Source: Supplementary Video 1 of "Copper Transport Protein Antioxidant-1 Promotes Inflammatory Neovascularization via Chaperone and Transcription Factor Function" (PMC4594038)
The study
The authors use mice lacking the copper transport protein Atox1, and cultured endothelial cells, to ask whether Atox1 has a role in inflammation and new vessel growth.

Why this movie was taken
It belongs to a set of four intravital recordings, two wild-type and two Atox1 knockout mice. The frames carry no genotype label; from the file order this one is probably wild type, but that is unsure. Living, anaesthetised mice received TNFα in the scrotum; three hours later the cremaster muscle was exposed and its postcapillary venules filmed (60x objective). Red: Alexa Fluor 647 anti-Gr-1 antibody, infused to mark neutrophils. Grey: apparently the bright-field image of the tissue. Single panel; the clock runs from 0 to about 3 min 0.7 s over 362 frames, about 0.5 s apart. Scale bar 10 µm.

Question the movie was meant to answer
How do neutrophils behave at the wall of a TNFα-inflamed venule, and does this depend on Atox1?

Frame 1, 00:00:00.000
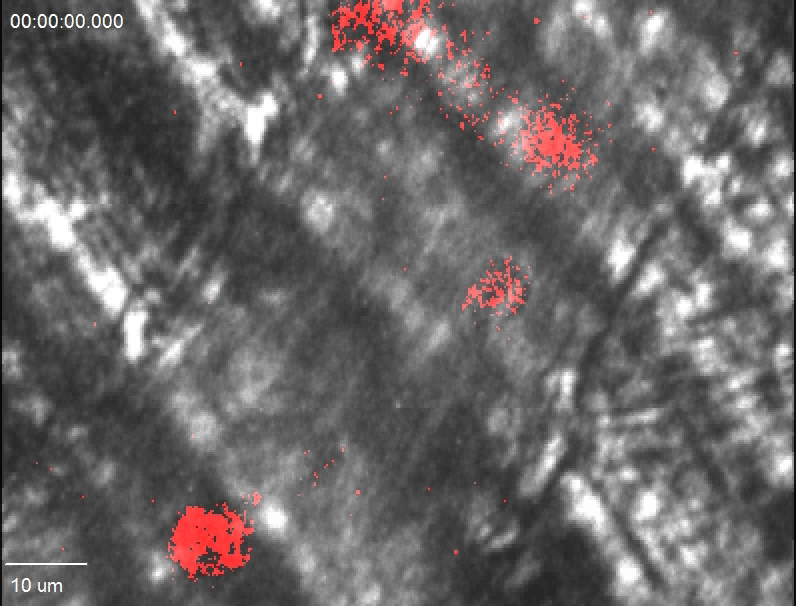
A venule draining mouse cremaster muscle is three hours or more into a TNFα response. Its endothelium is the gatekeeper: from other work, TNFα makes these cells display P- and E-selectin, which catch passing neutrophils and let them roll, and ICAM-1 and VCAM-1. Chemokines on the wall then activate neutrophil β2 integrins, which bind ICAM-1, so the cells arrest, crawl and eventually squeeze out between endothelial cells. Atox1 carries copper to secretory-pathway enzymes and also acts in the nucleus as a copper-dependent transcription factor [PMC5036036]; in cultured endothelium, extra nuclear Atox1 makes more monocytes stick [PMC9496719]. If it does the same here, its loss should leave fewer neutrophils held at the wall. The frames do not say whether this animal is wild type or knockout.

The vessel, roughly 40 µm wide, crosses the field obliquely between textured muscle. The bright bands that cross it nearly at right angles are probably edges of muscle fibres above or below it, not vessel walls. Neutrophils are already present: anti-Gr-1 marks one compact, roughly 9–10 µm rounded cell beside one of these bands, inside the vessel's outline, and looser patches of signal elsewhere. The rounded cell has not visibly flattened or polarised; the speckled patches are probably cells out of focus or weakly labelled. Gr-1 antibody can also bind some monocytes. One frame cannot separate rolling from firm adhesion, or show which face of the vessel the rounded cell sits on; how long each cell stays put will tell.

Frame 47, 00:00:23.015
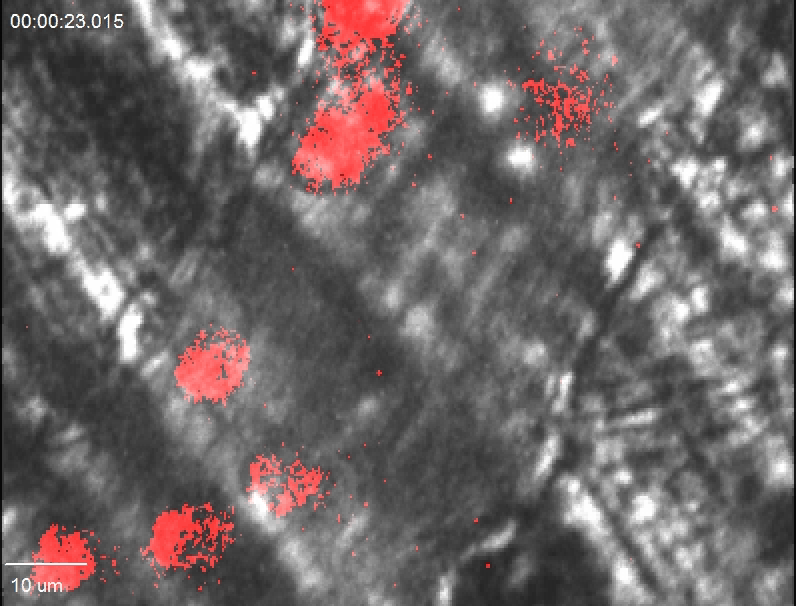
The TNFα-activated endothelium is catching neutrophils and letting them roll, so most cells on the wall are now moving. Rounded Gr-1-positive cells enter at the upstream end, pass the compact cell noted earlier and continue downstream, parallel to the streaks of flowing blood. One covers about 30 µm in 7–8 s, roughly 4 µm/s, and others reach about 6 µm/s. Free-flowing cells in venules are much faster, so these are probably held by selectin bonds that form upstream and break at the rear; in other work, β2 integrins in an intermediate state slow rolling further [PMC8417109].

The compact cell is within about 3 µm of its first position after 23 s, probably integrin-arrested, although its signal dipped near 7.5 s, so a focus change or replacement is possible. Rolling cells pass on both sides of it, so it sits on the near or far face of the vessel rather than at a side wall. It is still round, with no clear exit.

Not every other cell rolls freely. Near the downstream end one bright cell creeps at about 0.3 µm/s from about 14 s, and a blurred patch across the vessel from it has barely advanced since about 8 s. The mid-vessel patch seen at the start has gone, so that one was probably a passing cell.

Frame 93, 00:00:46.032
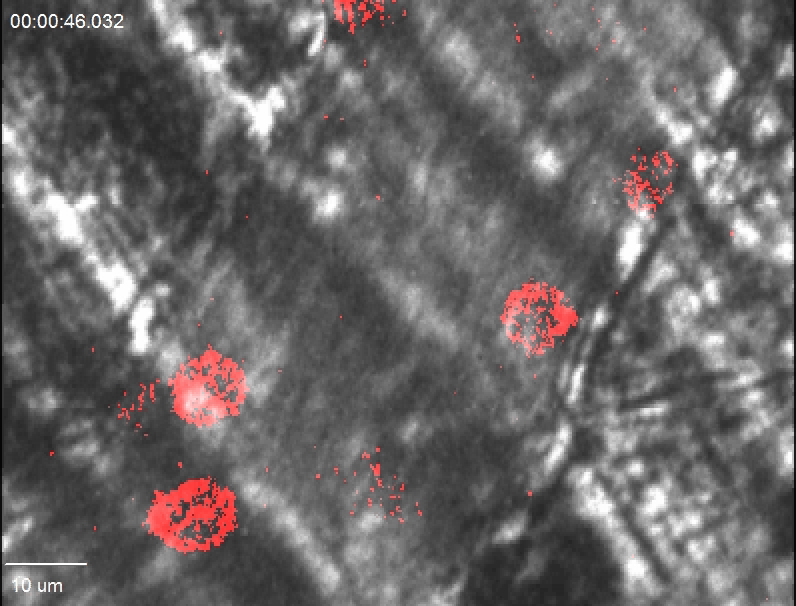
The inflamed wall is now doing two things at once: it holds one neutrophil firmly while others keep rolling past. The held cell stays within a few µm of its place through 46 s, and its fluctuating Gr-1 signal is probably a focus effect, which makes the replacement I raised earlier less likely. β2 integrins bound to ICAM-1 probably carry its load against flow. It has not clearly spread or left the vessel.

Around 42 s a second neutrophil lies against it, then creeps on at about 2 µm/s and is clear of that spot 4 s later, while the held cell stays put. That suggests both are on the luminal side, although cells at different depths could overlap.

Rolling cells arrive singly and in touching pairs, and some also appear near the far side wall. Probable matches mostly move at about 3–7 µm/s, with one pair leaving view within 4 s, so speeds vary. Several cells slow as they pass the held cell and speed up beyond it. Pairs may reflect neutrophils catching each other through L-selectin and PSGL-1, or chance crowding.

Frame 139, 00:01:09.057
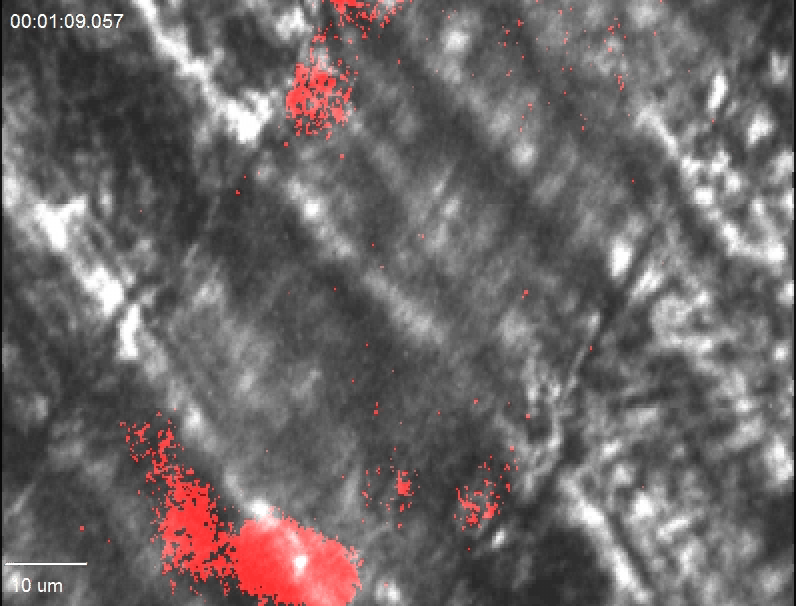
The venule wall keeps both kinds of contact going: one neutrophil stays held while a burst of others rolls by. The held cell shifts by no more than a few µm through 69 s, past the 30 s cutoff often used to score firm adhesion. Another Gr-1-positive cell lies against it at 50 s, is gone by 53 s, and newcomers touch it from about 66 s. Its bonds, probably clustered β2 integrins on ICAM-1, withstand these contacts. It now looks longer and narrower, but overlap could explain this, so spreading remains unproven.

From about 51 to 62 s several neutrophils pass close together along the flow, mostly at about 3–7 µm/s if matched correctly. One label patch reaches about 16 µm, either touching cells or one stretched by flow.

A faint patch nearer mid-vessel appears as this burst passes, near 61 s, and then stays in place to 69 s while its neighbour rolls on. It is probably a neutrophil that has slowed or stopped outside the focal plane. Another faint cell appears beside the far side wall near 67 s.

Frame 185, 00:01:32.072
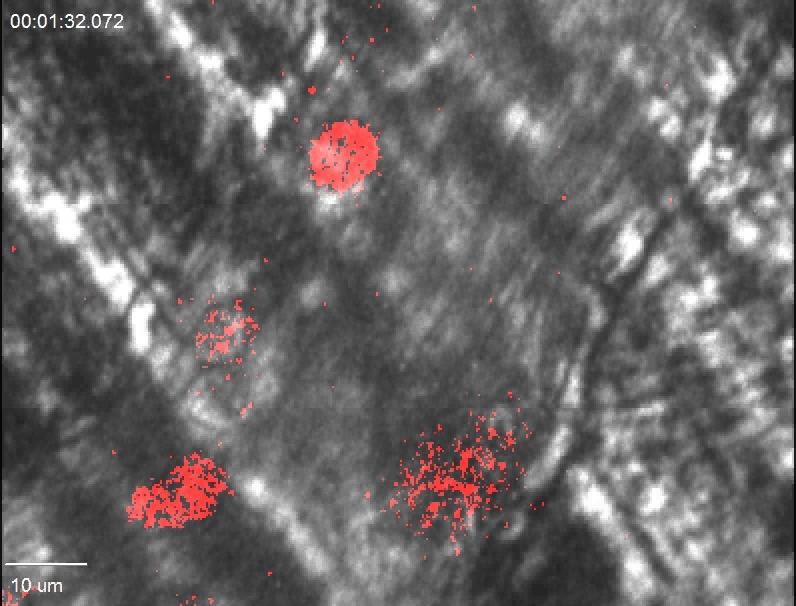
The inflamed wall now supports several neutrophils at different stages of capture, but few passing cells convert to arrest. The held neutrophil stays on through 92 s. It was compact and round at 73–76 s, so the longer shape I noted at 69 s was probably overlap with the touching cell. The newer oblong outline may be overlap too.

The cell beside the far side wall sharpens into a ring about 8 µm across, separate from the faint mid-vessel patch. It lingers until about 89 s but creeps roughly 5–9 µm downstream, about 0.3–0.5 µm/s, so it is braked rather than firmly arrested. Another bright Gr-1-positive cell upstream of it creeps downstream at a similar 0.5 µm/s from about 73 s, closing in until the two merge into one broad, weaker signal by 92 s. Motion this slow and steady suits integrin-assisted slow rolling.

Other neutrophils reach the held cell, including a touching pair near 84 s, and move on within seconds. Their selectin bonds probably break before chemokine signals fully activate their integrins. A large, diffuse cell or cluster crosses the vessel at 70–78 s, at roughly 6 µm/s. No exit is visible.

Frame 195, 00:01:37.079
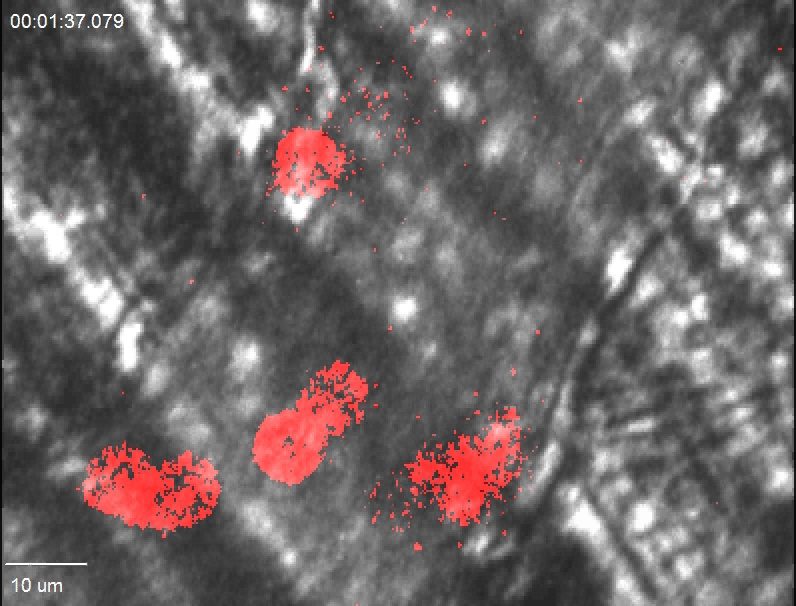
The TNFα-activated wall keeps rolling and holding separate even where the cells touch. Two neutrophils already beyond the held cell continue downstream at about 5 µm/s; one leaves view, and the other seems to have covered about 23 µm by 97 s. More arrive at the held cell by about 94 s. Two of these, if matched correctly, then roll on together at 5–6 µm/s, staying about 9–10 µm apart. Such similar speeds suggest similar selectin bonding, and in TNFα-treated cremaster venules β2 integrins also help to set rolling speed [PMC8417109].

The two-lobed, roughly 17 µm label at the held site is probably the held neutrophil, still in place, with a newcomer upstream against it, rather than one spread cell.

The broad label near the far side wall, probably the two slow cells in contact, fades around 96 s, as label blurs elsewhere too, then returns in place. This favours defocus over detachment. It advances only about 2 µm in 5 s, no faster than its earlier creep, so it remains strongly braked without proof of arrest. No rolling cell clearly converts to arrest, and no exit is visible.

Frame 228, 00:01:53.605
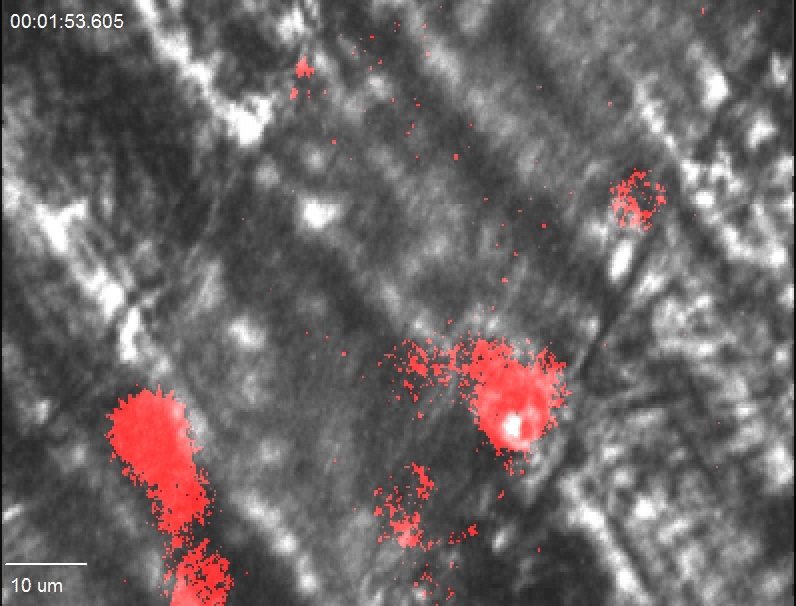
The inflamed wall keeps handing neutrophils along, and it now lets one of its slowest cells go. Near 102–103 s the leading neutrophil of the side-wall pair pulls free and rolls off along that wall at about 4 µm/s, while its partner stays behind as one round cell. Its selectin and integrin bonds probably gave way together, since it accelerates within a second. Newcomers roll up behind the partner from about 103 s; one passes on toward mid-vessel.

Elsewhere rolling continues: one cell, if matched correctly, enters near 107 s, passes between the two sites and covers about 32 µm by 113 s, roughly 6 µm/s.

The Gr-1 signal of the held neutrophil fades from about 101 s and almost vanishes at 103–105 s, while the side-wall cell stays bright. A label returns at the same spot by about 106 s. Defocus at a different depth could explain this, but so could replacement, so its continuous arrest is less certain than I suggested. Other cells now touch it in a chain.

Near the side wall, the outline at 108 s is again two touching lobes, favouring overlap over spreading. Both creep downstream, and by 113 s the rounded lead cell is about 9 µm beyond where the rear lobe lay. No exit is visible.

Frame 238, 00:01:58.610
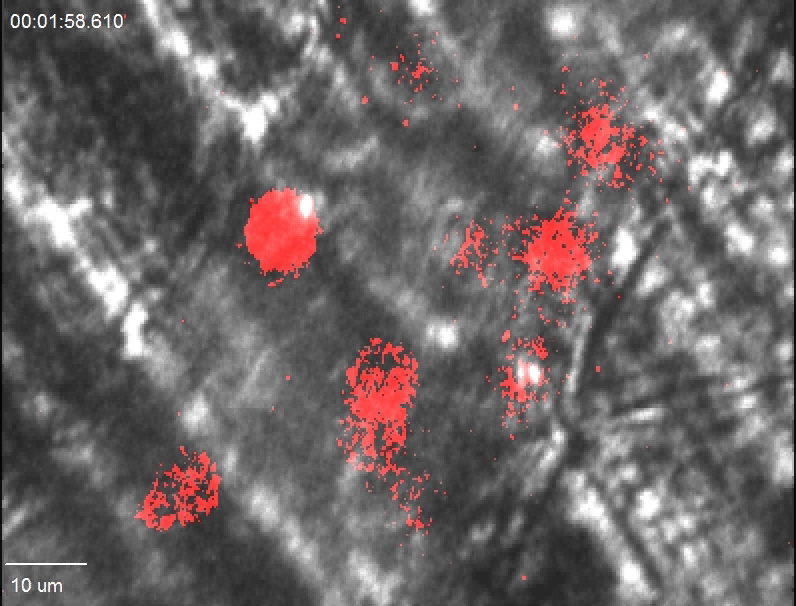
The wall keeps one neutrophil fixed while releasing its neighbours, so contact with an arrested cell still does not pass on arrest. As the chain breaks up, the middle Gr-1-positive cell stays within about 1 µm of its place from 115 to 119 s. It is probably the original held neutrophil, though crowding leaves that match uncertain. Its oblong outline could be slight flattening, but its patchy label makes spreading unproven.

The round cell just downstream hesitates at about 3 µm/s, pulls free near 115 s, then speeds up from 4–6 to roughly 10–12 µm/s near 118 s. Probably its selectin bonds thinned out, or it shifted into faster flow away from the wall. A trailing, loosely touching pair passes the held cell at about 6 µm/s.

Near the far side wall, one neighbour rolls off at about 2–3 µm/s while the slow cell advances only 2–3 µm, dimming. That matches the creep seen here since about 70 s, so this cell is still braked rather than firmly arrested, although its dimming leaves the match uncertain. No exit is visible.

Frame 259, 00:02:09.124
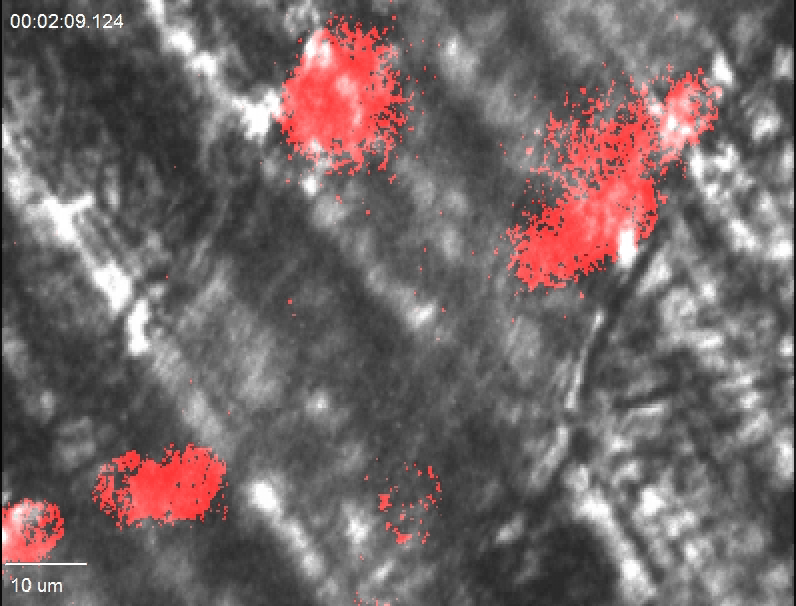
The far side wall is now slowing neutrophils into a queue, some 20–30 µm downstream of the patch where the slow pair had lingered. The Gr-1-positive cell left at that patch has probably lost its hold: if matched correctly, it creeps a few µm after 119 s, slides about 10 µm downstream around 122–124 s, then slows to roughly 1–2 µm/s behind cells already creeping ahead. Others close in, including one arriving from mid-vessel, forming a touching chain by 124–127 s. A locally stickier endothelium (more E-selectin or ICAM-1), bonds between neutrophils, or simple obstruction by slow leaders could each explain this. None of the chain is clearly arrested.

At the original site, the held neutrophil remains within about 1 µm through 126 s. Its roughly 16 µm outline at 129 s is probably that cell plus a newcomer arriving from upstream, so it does not show spreading.

Away from these sites, rolling stays faster. The freed round cell leaves at 7–8 µm/s, no longer accelerating, and another cell crosses at about 5–8 µm/s. A large label appears abruptly downstream at 128.6 s and covers about 7 µm in the next half second, so it could be a defocused cell, or overlapping cells, dropping toward the wall from faster flow. No exit is visible.

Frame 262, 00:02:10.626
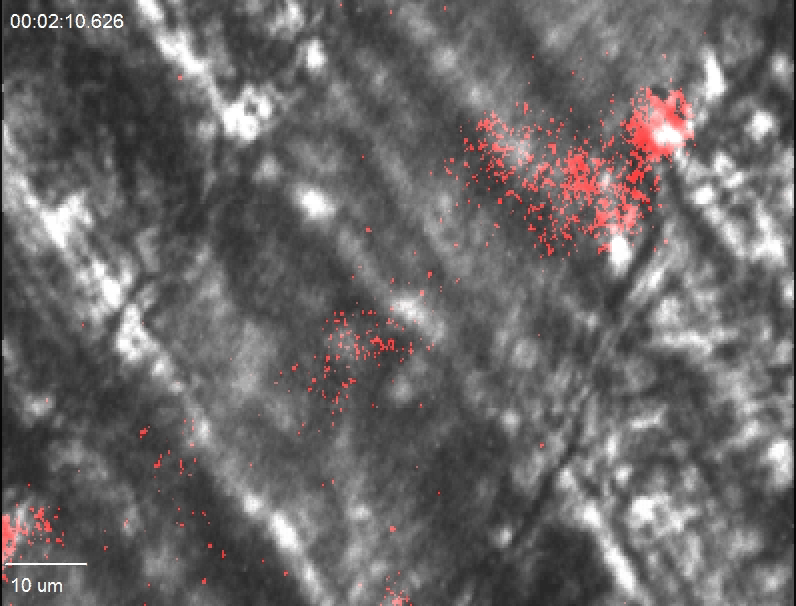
The inflamed wall keeps passing neutrophils downstream, but its hold on those that remain cannot be judged at the end of this interval. Between 130.1 and 130.6 s, Gr-1 signal weakens at nearly every site at once and the bright-field texture changes too, so a focal shift is likelier than mass detachment. The held neutrophil stays within about 1–2 µm through 130.1 s, shedding its long outline, which fits the overlap I suggested. Its near-disappearance at 130.6 s is therefore weak evidence of release.

The queue near the side wall is loosening: until 130.1 s one of its cells moves at about 4–5 µm/s, faster than the earlier creep, so its selectin bonds are probably breaking more quickly. At 130.6 s one compact cell in the queue is sharp, while its neighbours blur.

The large label leaves view as a unit at 7 µm/s or more, suggesting one cell or a cohesive cluster. No exit is visible.

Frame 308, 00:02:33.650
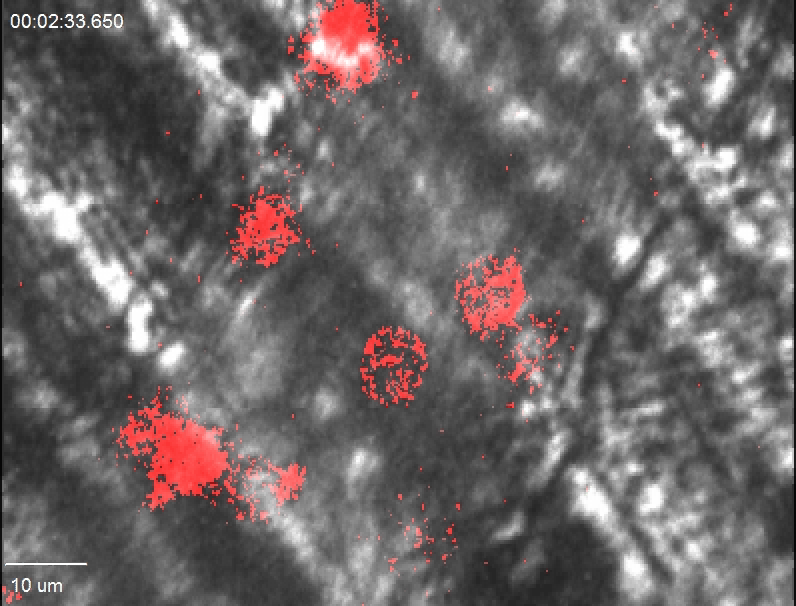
The endothelium keeps its grip on the held neutrophil while other cells roll by. Its Gr-1 signal is back at the same site within a few seconds, strengthening the case that the blackout was defocus. It stays compact and round, shifting only about 2 µm downstream by 153 s; a neighbour overlapping its upstream side makes the joint outline look displaced.

Contact here again goes with braking. One neighbour lies against the held cell from about 136 s, creeping at 1 µm/s or less, then is released near 147 s and rolls off at about 3–4 µm/s. About ten seconds of braking followed by release suggests integrins that were only partly activated, or drag from the held cell. A second neighbour closes in from upstream at about 2 µm/s and touches by 149 s.

The queue by the far side wall has dispersed by about 143 s, so that patch slows neutrophils without clearly holding them. Few cells roll at 142 s, yet roughly eight Gr-1-positive cells are present at 153 s; uneven delivery probably explains this better than changing adhesiveness. No exit is visible.

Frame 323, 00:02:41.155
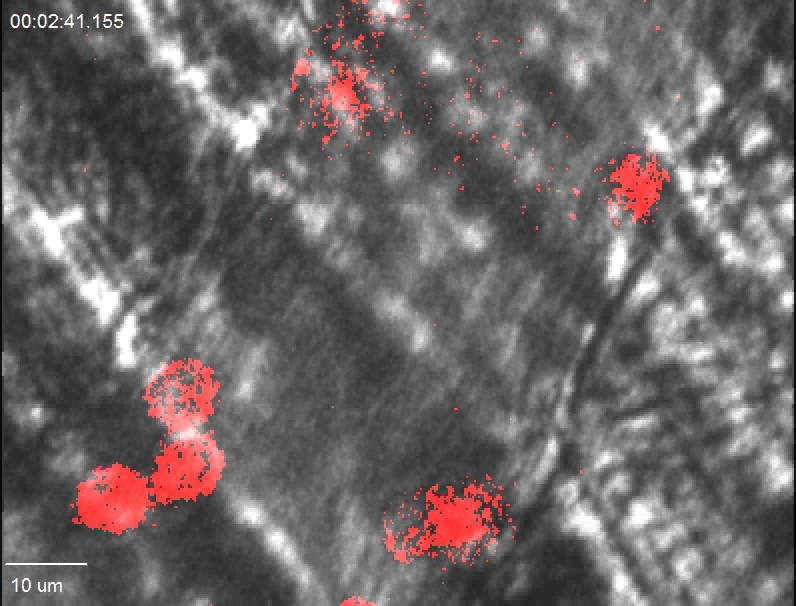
The inflamed venule is slowing neutrophils to different degrees at the same moment, and the original site remains its firmest. The long label there resolves into two round, touching cells. One stays within about 2 µm relative to the drifting tissue, while its neighbour edges around its downstream side at only 1–2 µm/s. The stationary one lies where the held cell had been, so it is probably the original neutrophil. A third cell rolls in at about 3 µm/s and touches the held one by 161 s. All three remain round, with no clear spreading.

Another cell that had passed beside the held one crosses mid-vessel and fades by 157 s, probably leaving the focal plane rather than losing contact. A cell along the far side wall moves at about 4 µm/s, while one farther upstream creeps at about 1 µm/s. That slowest cell may have more selectin bonds or early β2-integrin engagement, but arrest is unproven. No exit is visible.

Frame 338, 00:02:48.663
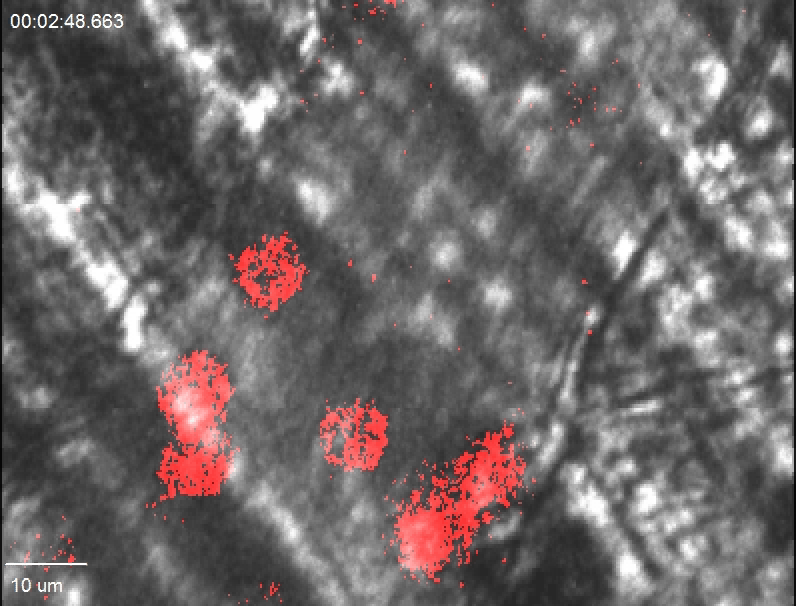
The two slow sites on this wall now separate clearly: one holds a neutrophil, the other only brakes them. At the original site, one Gr-1-positive cell stays within about 2 µm relative to the drifting tissue, still round. Its earlier neighbour edges away at 1–2 µm/s, then speeds up to 4–5 µm/s after about 166 s, probably as contact drag and rear selectin bonds are lost. The newcomer slows from roughly 3–4 to 1.5–2 µm/s as it passes around the held cell, now touching its downstream side.

Along the far side wall, the creeping cell I left as possible arrest advances about 7 µm, so it is rolling very slowly. A follower at about 1.4 µm/s closes in. This is the same stretch of wall where a pair lingered from about 70 to 112 s, some 30 µm upstream of the queue at 124–129 s. Braking that returns at one place favours a locally stickier endothelium, though obstruction by the leader remains possible. Between these sites, another cell rolls at 5–7 µm/s, so neither slow site governs all traffic. No exit is visible.

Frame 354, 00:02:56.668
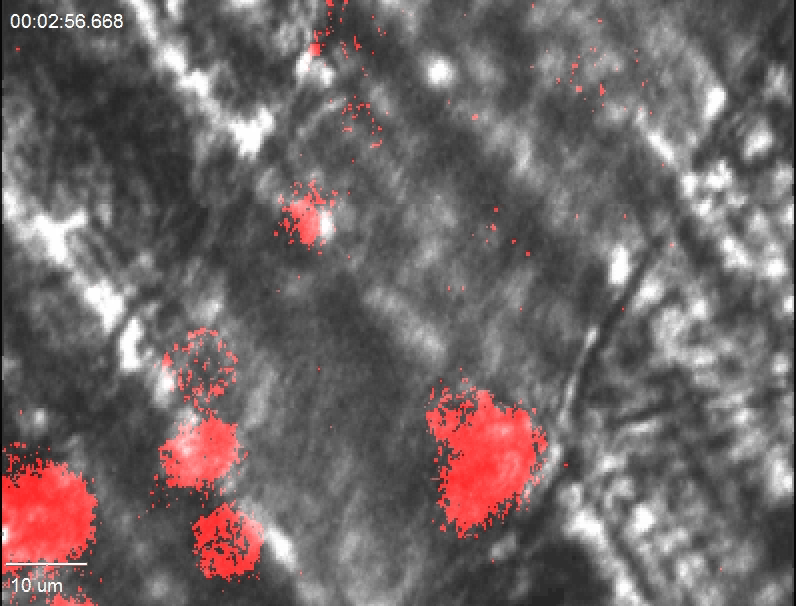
The patch near the far side wall now comes close to arresting a neutrophil, so my statement that it only brakes them was too strong. The queue's leading cell barely moves from about 170 to 175 s, at most about 2 µm after allowing for tissue drift, while its follower closes in below 1 µm/s. Early β2-integrin engagement would fit, but 5–6 s is too short to call firm adhesion. The label's extra lobe at 177 s is probably a third cell joining rather than spreading.

At the original site, the newcomer leaves the held cell's downstream side at about 2 µm/s, then rolls at 4–5 µm/s once clear, repeating the earlier release pattern. The held cell's Gr-1 signal fades around 172–175 s, starting as the whole field goes out of focus, and returns at nearly the same spot. By 177 s it appears to be the middle of a new three-cell chain, so its identity is again uncertain.

A brighter neutrophil upstream covers about 10 µm in 1 s, whereas a later one creeps at under 2 µm/s. No exit is visible.

